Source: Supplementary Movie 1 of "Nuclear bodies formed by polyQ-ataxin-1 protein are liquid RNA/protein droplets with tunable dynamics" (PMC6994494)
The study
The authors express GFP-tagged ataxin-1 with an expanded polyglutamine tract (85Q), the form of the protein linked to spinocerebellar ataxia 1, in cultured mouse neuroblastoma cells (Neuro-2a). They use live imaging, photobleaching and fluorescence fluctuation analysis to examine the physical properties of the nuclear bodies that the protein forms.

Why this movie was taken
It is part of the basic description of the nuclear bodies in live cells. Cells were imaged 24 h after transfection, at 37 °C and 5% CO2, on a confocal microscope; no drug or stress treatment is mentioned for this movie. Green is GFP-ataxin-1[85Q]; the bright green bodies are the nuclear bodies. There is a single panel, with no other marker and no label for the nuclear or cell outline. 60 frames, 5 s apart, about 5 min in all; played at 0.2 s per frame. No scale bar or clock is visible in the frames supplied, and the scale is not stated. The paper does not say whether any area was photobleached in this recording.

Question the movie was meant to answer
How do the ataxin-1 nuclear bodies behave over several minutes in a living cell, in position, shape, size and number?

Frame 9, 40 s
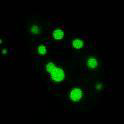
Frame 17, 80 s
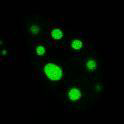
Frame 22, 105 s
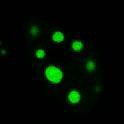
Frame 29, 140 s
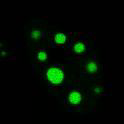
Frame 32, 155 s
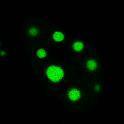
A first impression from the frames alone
The fused body looks too large for two spheres merging: projected area, not sphere volume, is roughly conserved. Seen, estimated by eye from the close-ups: just before contact, the smaller body's diameter is about 0.7 of the larger one's. After rounding at about 150 s, the product is about 1.25 times the larger body's original diameter. Two spheres that conserve volume should give only about 1.1-1.12 times, whereas conserving area gives about 1.24 times. By 260-275 s the ratio has fallen to about 1.15-1.2, closer to the sphere value. Inference: the bodies may be flattened, for example by a thin nucleus or layered chromatin. Alternatively, the product may first spread in the imaging plane and round up later in depth, take up protein, or the parents may have been cut away from their equators. The smaller lobe is still small at 40 s when it looks sharp, so its earlier blur alone does not easily explain the excess.

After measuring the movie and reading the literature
Merged droplet looks too big in one slice
In the one merger filmed, the fused ataxin-1 droplet looks larger than its visible parents allow, probably because the smaller parent lay partly outside the single imaging plane, although this cannot be proved without depth images.

What cannot be tested comes first: this is one merger in one cell, in a single confocal plane, with no z-stack and no second movie. Depth is inferred.

Two GFP-ataxin-1[85Q] nuclear bodies join at about 35 s and round up over minutes. The size excess is real. The parents measure about 8.4 and 13.1 px; spheres of those sizes would give a product 1.08 times the larger parent. It is 1.26 at 65-80 s and 1.20 at the end, above the sphere value in 8 of 8 epochs. Saturation, duplicate frames and bleaching do not explain it.

Area is not simply conserved. It rises 18% above the parents' sum and settles 7% above it. The final diameter ratio does match area conservation, and simulated flat discs give 1.20, so flattened bodies cannot be dismissed.

I favour a hidden-parent explanation. The small body's edge is softer than that of a focused body of similar apparent size in 6 of 6 frames before contact. Its core is about 0.77 as bright as its partner's; after contact the lobe brightens steadily to equality by about 90 s, and the pair's signal rises 13%. Other in-focus bodies barely change and the nucleoplasm does not fall, so visible sources do not supply the increase. Once joined, an in-plane volume estimate is the same at 65-80 s as at the end. This fits a sphere whose widest part lay off the plane and was drawn into it. Simulation recovers 1.08-1.09 for an in-focus small sphere and 1.26 for a large one about 4 px out of plane.

Several measurements weaken this. A sharp small body elsewhere is also dimmer (0.88), so size explains about half the dimness. The simulated small disc is wider and sharper than the real one. With heavy axial blur the fit predicts only about 1.11. The volume estimate bulges 10% midway. The gap before contact, which I first counted as evidence, is equally well given by flat bodies not yet touching, and I drop it.

The source paper appears to show this event in Supp Fig 2 without measuring it. Its one other usable fusion, [30Q] with both parents sharp, gives about 1.2 by eye against 1.18 for spheres and 1.32 for areas. The nearest paper opened, PMC2200796, reports ataxin-1 body fusion and its duration.

What is left is a probable sectioning artefact (about 70%) on an ordinary droplet fusion. It cautions against reading volume from one slice and makes no claim about other cells or mergers.

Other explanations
Flattened bodies conserving area: about 15% (raised). For: simulated flat discs give 1.195-1.208, matching the final 1.20. Against: area overshoots to 1.26 first; focused flat discs give edge 0.91 and amplitude 220, not 1.18 and 190; the [30Q] pair is nearer the sphere value (1 event, by eye).
Spreading in the plane, then rounding in depth: about 6%. For: area falls late. An in-plane prolate body of fixed volume whose aspect goes 1.36 to 1.07 should lose 7.7% of area; seen 8%. Against: the middle lags (aspect 1.16, area still 215), so this simple account is incomplete.
Net protein uptake: about 4%. Pair signal rises about 5.7k while BR+T+TR+L change only 76.8k to 76.5k and nucleoplasm does not fall (about 5.5 to 6.1). Later these bodies drop to 74-75k, mostly BR. Uptake from outside the slice is untested.
A third hidden body joining: about 3%, not excluded.
Display saturation or image blur alone: about 2%; three thresholds agree, and in-focus simulation of r = 4.2 gives 1.08-1.09.

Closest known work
Nearest opened: PMC2200796 (passages): GFP-ataxin-1 accumulations in Cos-7 move and fuse, with fusion time compared by polyQ length. Same event; no area or volume budget in the passages read. PMC6879204 (passages): human nucleoli coalesce over hours; volume is computed from area assuming spheres, the assumption at issue. PMC9424315 (passages): nuclear speckle droplets coalesce in oocytes, tracked in 3D. PMC11574006 (search abstract only): condensates deform and coalesce under confined migration. What is left as new is only a size budget for one event, with a probable sectioning cause.

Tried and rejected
Fixed-threshold areas alone for the small body (it is dim; replaced by soft-edge fits). Global drift or bleaching as the cause. Clipping. Strict area conservation throughout. Contact geometry as proof of a depth offset: withdrawn after the flat-disc simulation. A unique depth: r and z trade off with assumed blur. Dimness alone as proof of defocus: body L is partly dim too.

